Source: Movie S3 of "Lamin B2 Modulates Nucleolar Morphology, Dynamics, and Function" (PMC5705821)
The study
The authors lower lamin B2 by siRNA in human DLD-1 colorectal cancer cells and test what this protein does in the nucleolus. They often add actinomycin D (Act D), which inhibits RNA polymerase I.

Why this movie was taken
It belongs to the live imaging of nucleolin under Act D. The file has no descriptive caption; the text cites Movie S1 for control cells and S2 and S3 for lamin B2-depleted cells, so this is most likely a depleted cell. Green is nucleolin tagged with GFP, expressed from a plasmid. Single panel: a 3D confocal reconstruction in a gridded box. In the experiment z-stacks (0.34 µm steps) were taken every 1.3 min. Scale bar 4 µm. The clock and time colour bar are at lower right; the clock reads 0:00:00.000 in both the first and last frames, so it is unsure whether the movie runs through time or shows one time point.

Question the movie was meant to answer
How is GFP-nucleolin distributed in 3D in a lamin B2-depleted, Act D-treated cell, and does it change?

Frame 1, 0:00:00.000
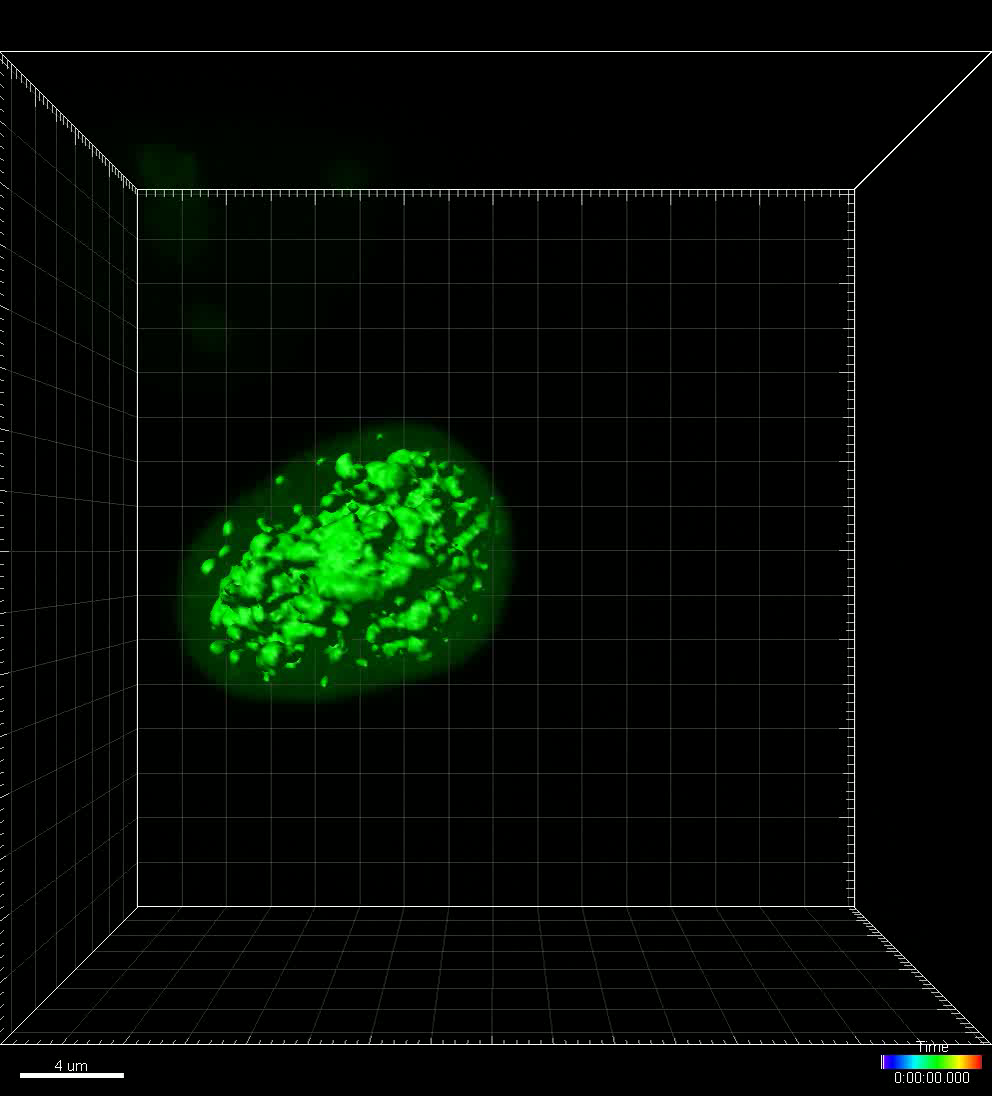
Nucleolin normally concentrates in the nucleolus, the compartment where RNA polymerase I transcribes ribosomal DNA and pre-rRNA is processed and assembled into ribosomal subunits. It binds RNA and exchanges with a nucleoplasmic pool, so its location partly reflects how much nascent rRNA holds it in place. Actinomycin D blocks polymerase I; in DLD-1 cells expressing nucleolin-GFP, treated cells show nucleolin speckles in the nucleoplasm [PMC6165600]. Lamin B2 belongs to the lamina beneath the nuclear envelope, and the experiment asks whether losing it, probably the case in this cell, changes how nucleolin behaves under that stress.

Here the nucleus, about 13.5 µm long, already holds GFP-nucleolin in a dispersed state. A dim nucleoplasmic pool fills it to a smooth oval edge, and many nucleolin-rich bodies, from specks to irregular clumps, are scattered through much of its interior. The largest mass, near the centre, is probably a remaining nucleolus, though no second marker confirms this. A much dimmer neighbouring nucleus instead keeps its nucleolin in a few compact bodies, probably nucleoli. Neighbours in one dish presumably had the same treatment, so plasmid overexpression may contribute to the dispersal here, alongside release from nucleoli. The rendered surfaces depend on a threshold that can make modest enrichments look like solid bodies. One frame cannot separate the effect of lamin B2 loss from that of the drug.

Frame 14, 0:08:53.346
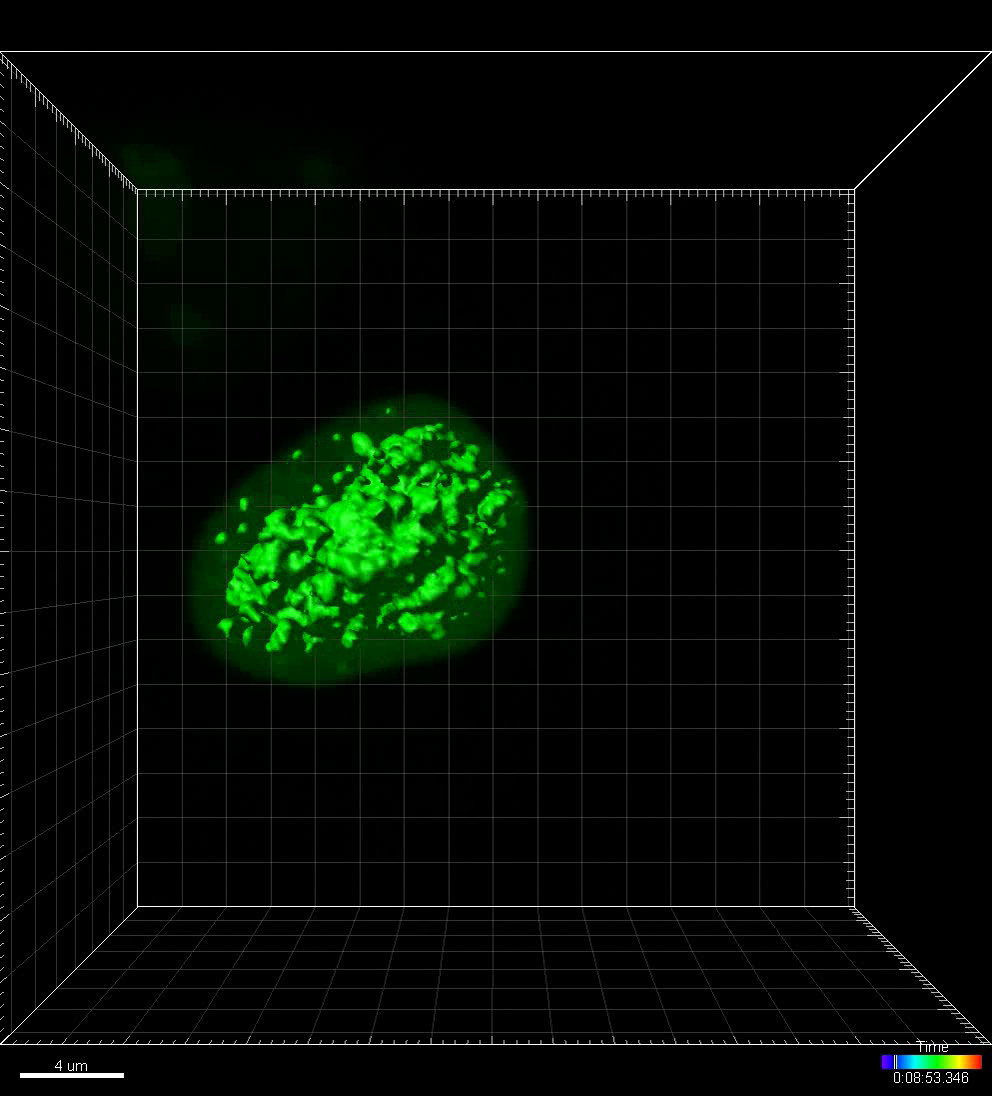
GFP-nucleolin keeps its dispersed arrangement over nearly nine minutes; the advancing clock shows this is a true time series. The central mass, the clump near one pole and the row of small specks along one flank hold their relative positions as the nucleus shifts by roughly 1 µm. Small bodies and the bridges between them change shape, join or vanish from one time point to the next, but most of this is no larger than the rendering's threshold flicker. I see no sustained fusion into larger drops, nor a return of nucleolin to one compact nucleolus.

The persistence suggests the bodies are held in place, probably by surrounding chromatin or bound RNA, rather than diffusing freely. Stable bodies need not mean stationary molecules: in photobleaching studies of other cells, nucleolar proteins exchange quickly with the nucleoplasm. The dim neighbouring nucleus, with its compact nucleolin bodies, shifts about as far in a different, partly opposite direction, so uniform stage drift cannot explain the motion and the cell or its nucleus is probably moving.

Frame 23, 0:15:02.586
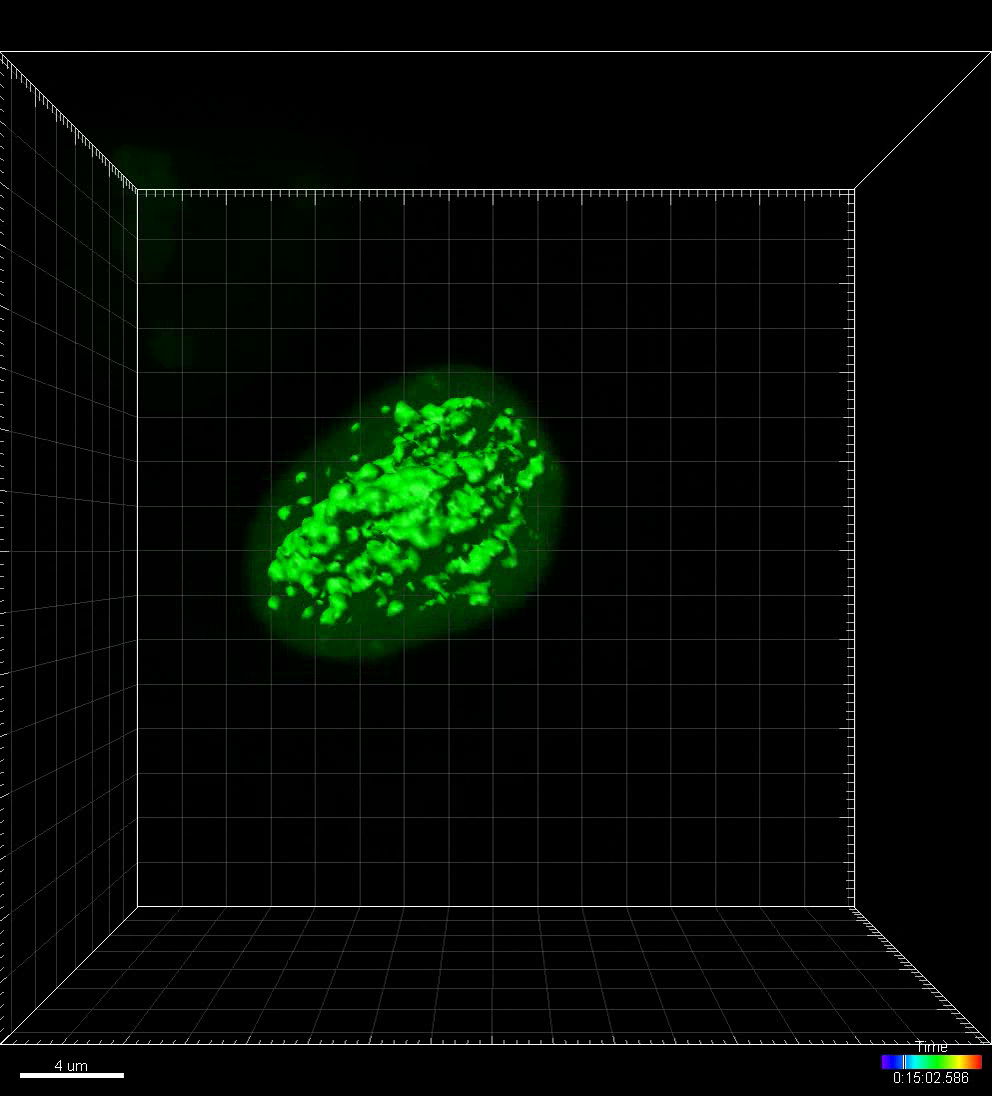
The nucleus now moves faster and begins to shorten along its path, carrying its nucleolin-rich bodies with it. It stays nearly in place until about 11 min, then travels roughly 2 µm in 4 min. Its trailing side advances more than its leading side, so its extent along the path falls from about 13 to 12 µm. The outline's long axis swings by about 10°, but the bodies barely rotate, so this is mainly a change of shape rather than a turn. The dim neighbouring nucleus shifts a little the opposite way, so uniform stage drift is unlikely to explain the motion. Forces from the cytoskeleton or from adjacent cells probably move and press on this nucleus; without a control cell, I can't tie that to lamin B2 loss.

The row of specks along one flank, the central mass and the gap beside it keep their order through the move, which strengthens the idea that the bodies are embedded in a chromatin-rich interior. The central mass now joins the clump toward one pole in a longer ridge, but a slight tilt or the surface threshold could produce this. GFP-nucleolin stays dispersed, with a nucleoplasmic pool still filling the nucleus, so I see no sign of its recovery into a compact nucleolus.

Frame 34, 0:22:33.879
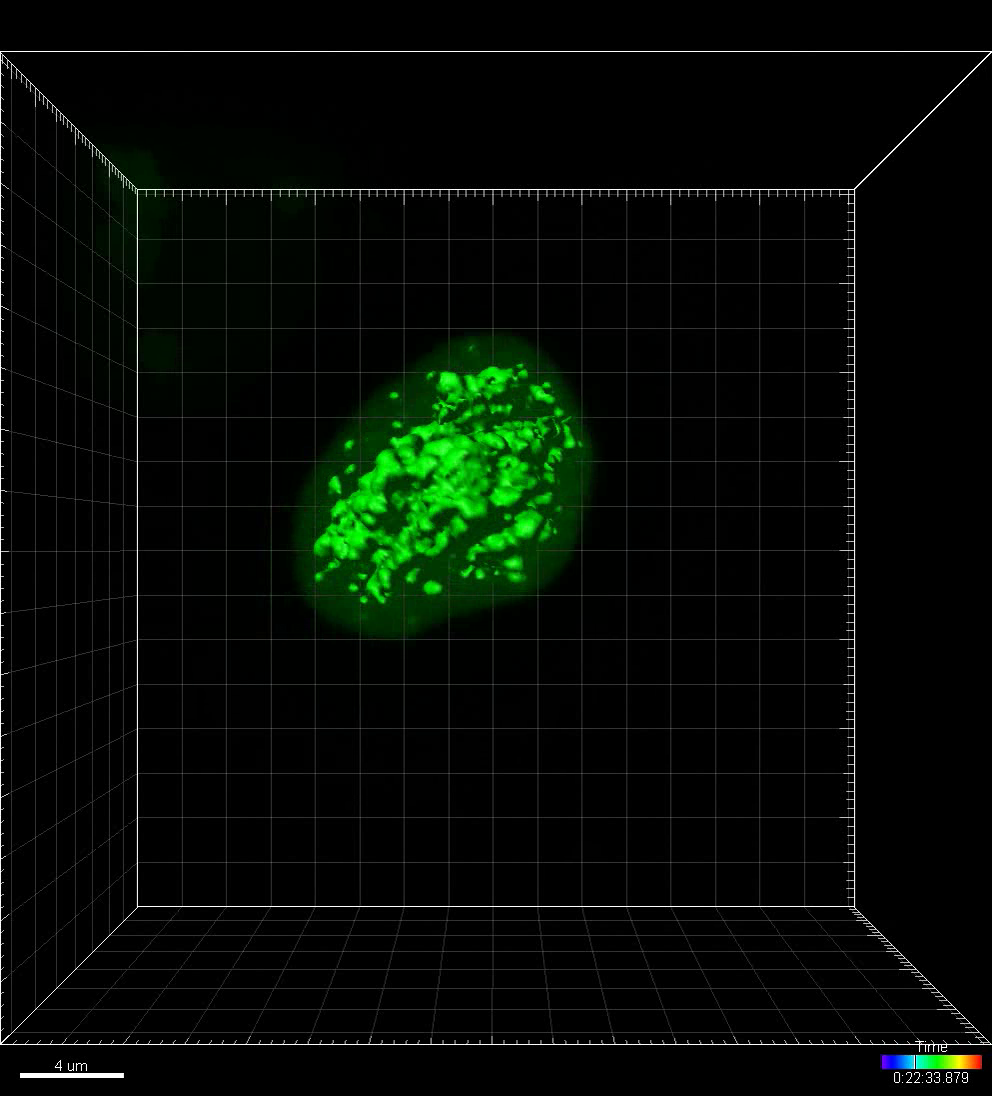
The nucleus keeps moving the same way, about 2 µm in 7.5 min and so slower on average than in the previous burst, and its nucleolin-rich bodies travel with it. The flank specks and a round body near the opposite edge keep their order, so nucleolin's dispersed organisation survives continued movement. The dim neighbouring nucleus again drifts slightly the other way, favouring motion of this nucleus over uniform stage drift.

The nucleus continues to shorten along its path, from about 12.1 to 11.5 µm, and the bodies draw together in the same direction. The interior is therefore probably deforming with the envelope. A concavity along one long side is no deeper than about 0.3 µm, too slight to count as a clear bend. Cytoskeletal or neighbouring-cell forces may be compressing the nucleus, and lamin B2 loss might make it more deformable, but a change in tilt could look similar.

The longer ridge described at 15 min breaks and rejoins and is now divided by gaps, so it was probably not lasting fusion. A nucleoplasmic pool still surrounds the bodies, and GFP-nucleolin shows no net consolidation into a compact nucleolus.

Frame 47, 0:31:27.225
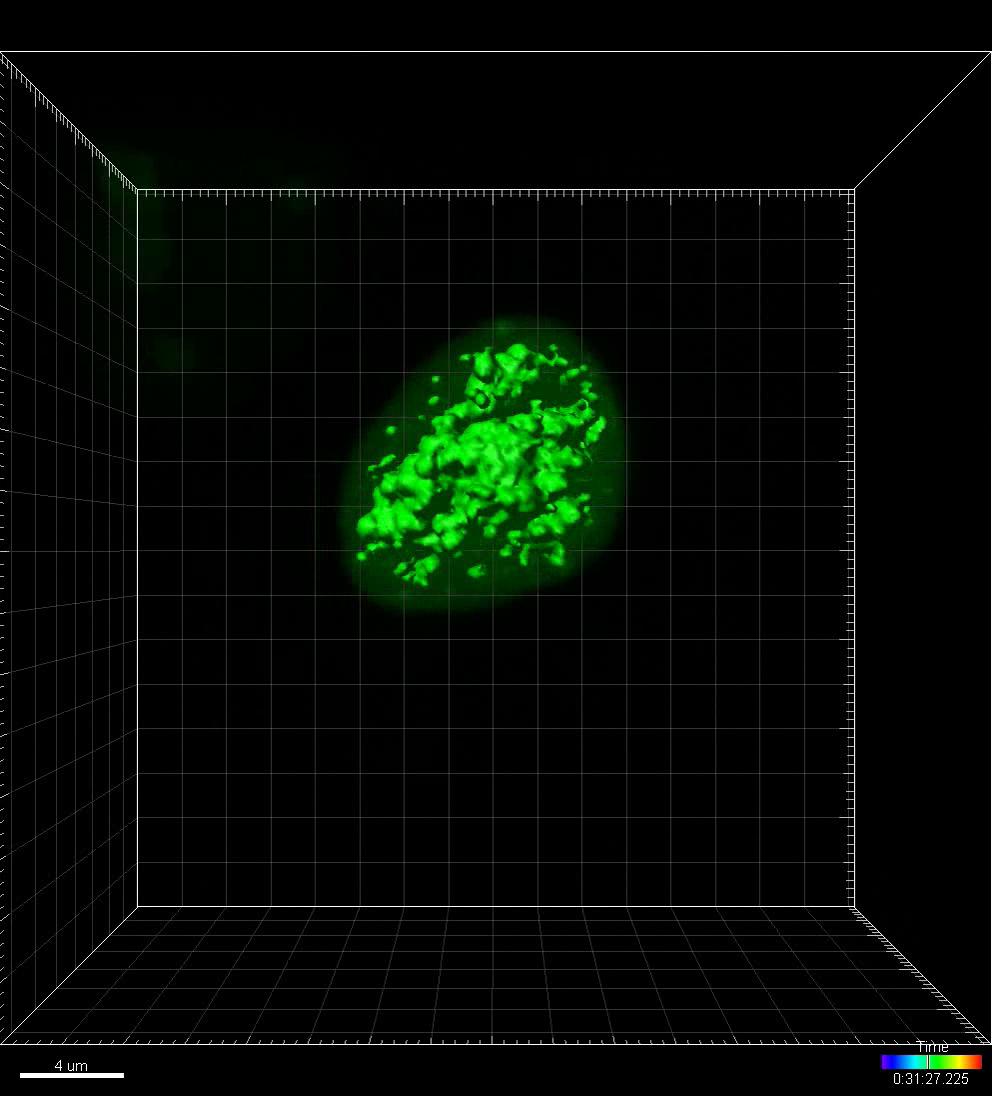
The nucleus continues its gradual movement in the same direction, about 1.7 µm in 9 min, and its nucleolin-rich bodies travel with it almost as one unit, with only slight further shortening along the path, to about 11 µm. The flank specks keep their order and spacing, which again fits bodies held in the nuclear interior. The dim neighbouring nucleus no longer drifts the opposite way but moves about half a micrometre the same way, so a little shared drift may now add to this nucleus's own motion.

The faint concavity along one long side is no longer distinguishable, so it is not evidence of a lasting shape defect from lamin B2 loss.

Between the polar clump and the central mass, a small ring-shaped body appears by about 27 min and is still there 4 min later, outlasting the usual flicker. It may be nucleolin around a poorer core, but a gap in the rendered surface could look the same. Overall, GFP-nucleolin remains dispersed, neither consolidating into a compact nucleolus nor dissolving fully into the nucleoplasm.

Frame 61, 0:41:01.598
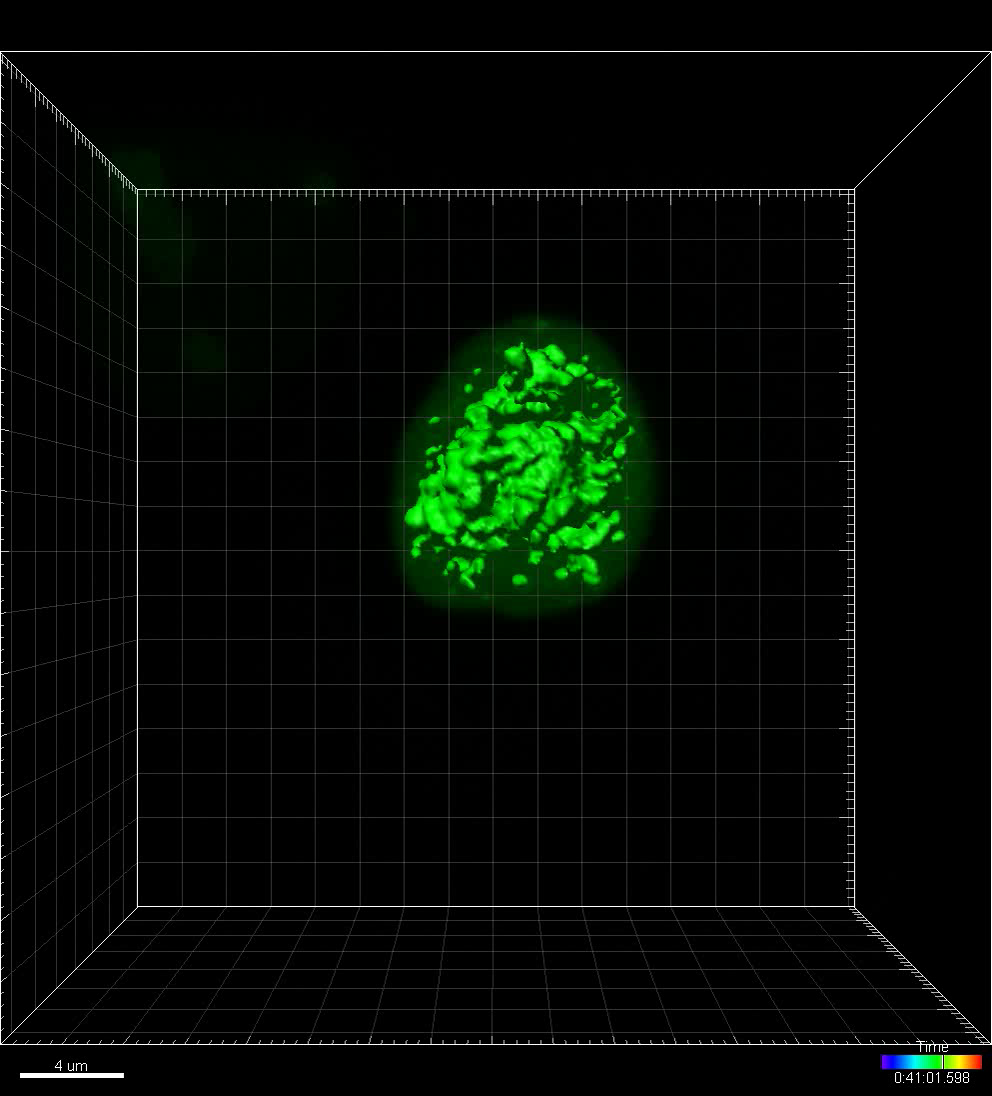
The nucleus keeps shortening along its path, as its trailing side advances about 2 µm and its leading side only about 1 µm, reducing its extent in that direction from roughly 11 to 10 µm. The nucleolin-rich bodies follow the same gradient: the flank specks on the trailing side move farther than bodies near the leading edge, while keeping their order, and the pattern as a whole rotates only a few degrees. The nuclear interior therefore seems to deform with its envelope, as expected if chromatin holds the bodies. A roll of the nucleus out of the viewing plane could give part of this, but the bodies are also spread slightly at right angles compared with the start, which roll alone would not produce.

The dim neighbouring nucleus now moves about 1 µm in the same direction, so much of this displacement is probably stage drift or collective cell movement rather than the nucleus's own travel.

The ring-shaped body is no longer recognisable, which weakens the idea of a lasting shell-like structure. The central bodies crowd closer and their bridges rearrange, but GFP-nucleolin still forms a dispersed network within a nucleoplasmic pool, with no return to a compact nucleolus by 41 min.

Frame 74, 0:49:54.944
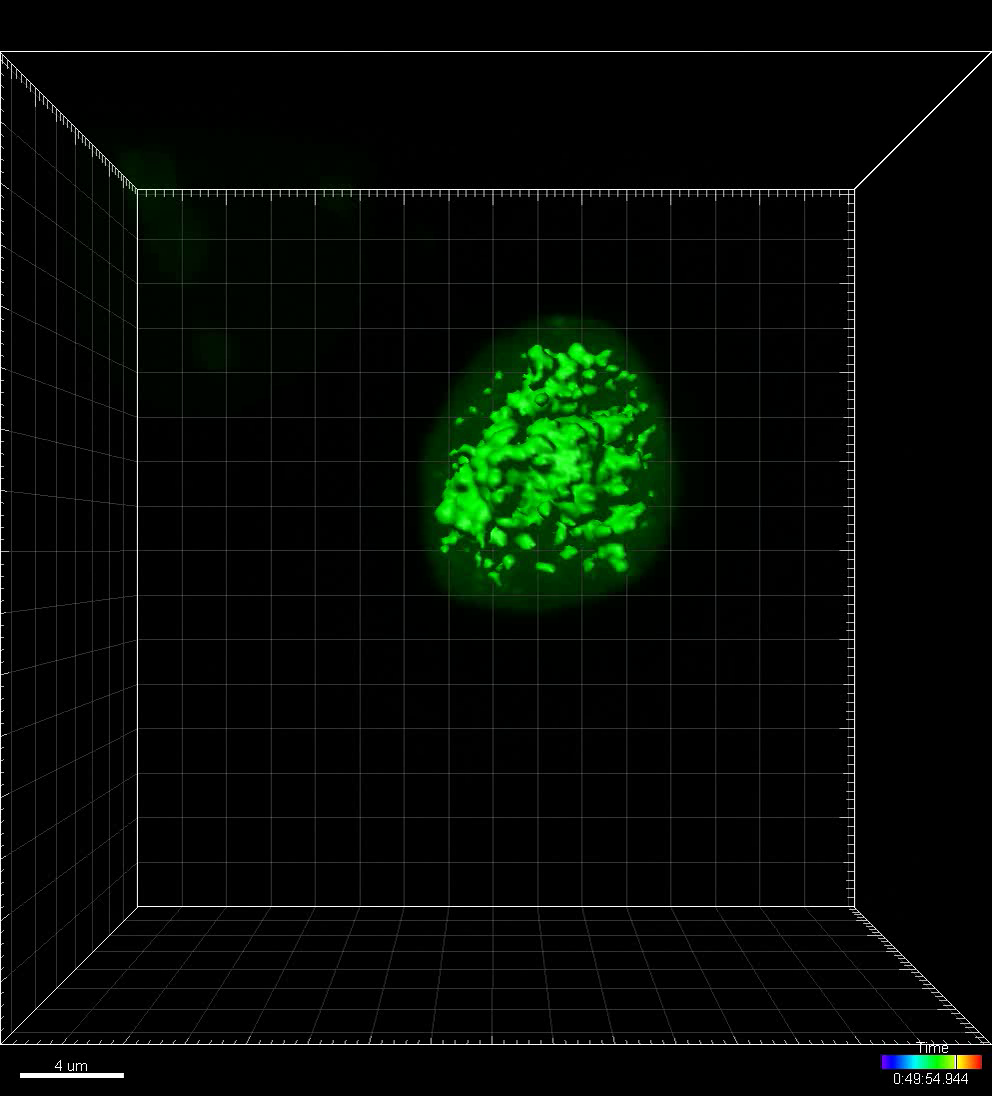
The nucleus drifts on slowly and GFP-nucleolin keeps its dispersed arrangement, with no new redistribution by about 50 min. The nucleus moves roughly 1 µm, while the dim neighbouring nucleus moves more than half that the same way, so stage drift or collective movement again probably accounts for much of it. Its trailing side advances only slightly more than its leading side, so the earlier narrowing nearly levels off, and the compact outline persists without reversing. The flank specks stay in order and the bodies travel almost together, as expected if chromatin or bound RNA holds them.

Connections near the central mass break into smaller pieces and re-form, but the clumps neither fuse into one lasting mass nor disappear. Small ring-like hollows come and go in more than one clump, which makes gaps in the rendered surface a likelier explanation than a stable nucleolin shell for the earlier ring. A nucleoplasmic pool still surrounds the bodies, so I see neither full dispersal nor recovery of a compact nucleolus.

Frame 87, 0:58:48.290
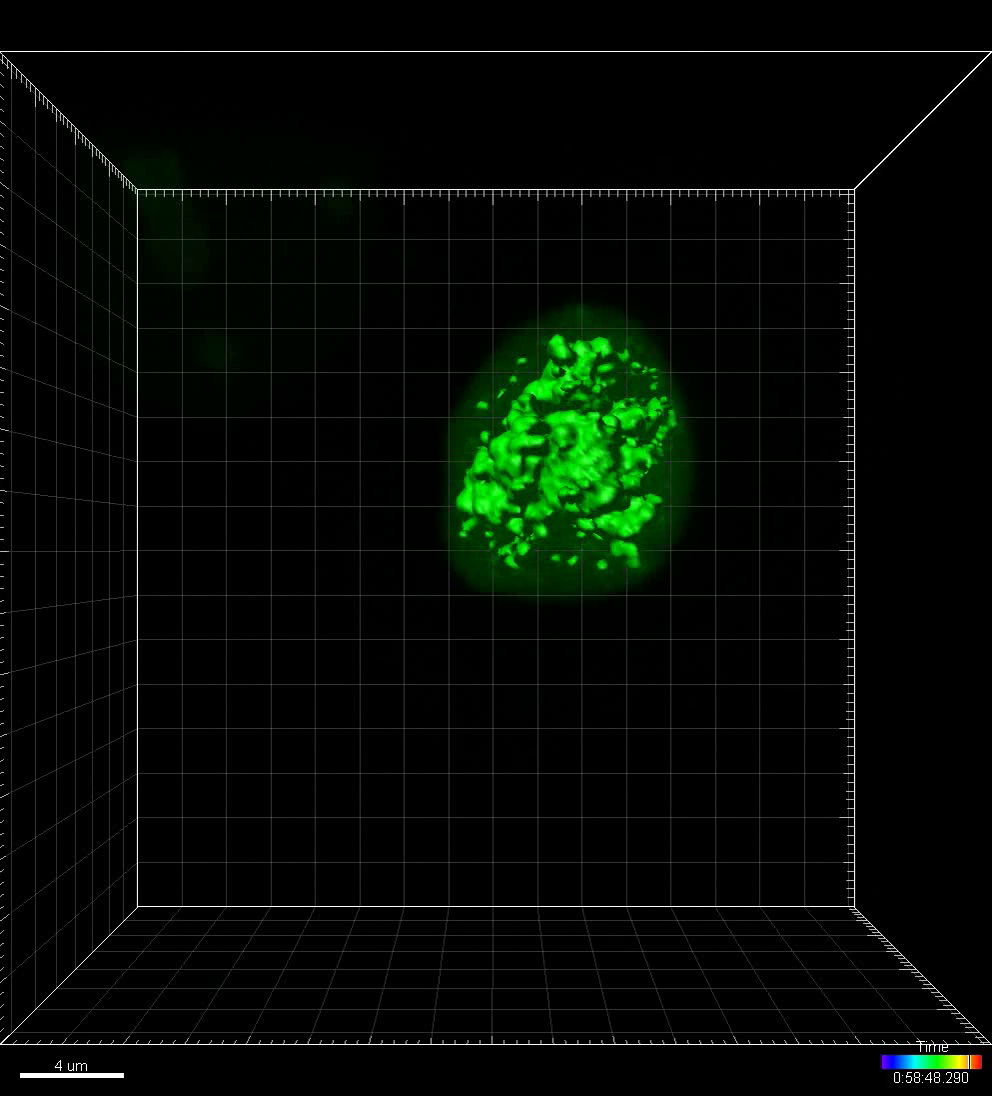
GFP-nucleolin stays dispersed through the interval to almost 59 min, while the nucleus shifts as a nearly rigid unit. Both sides of the envelope advance by about 0.8 µm, so the width stays near 10 µm and the narrowing seen around 41 min has stopped without reversing. The dim neighbouring nucleus barely moves this time, so most of this slow travel probably belongs to this cell or its nucleus rather than to the stage.

The flank specks and polar clump move with the envelope and keep their order, again as expected if chromatin or bound RNA holds the bodies. One clump on the leading side becomes a more continuous, elongated body by about 51 min and remains recognisable to the end of the interval, so neighbouring bodies may have joined locally. Its outline still fluctuates, and the surface threshold could bridge closely spaced pieces. Elsewhere the links break and re-form, with no net coarsening, loss of the nucleoplasmic pool or return to a compact nucleolus.

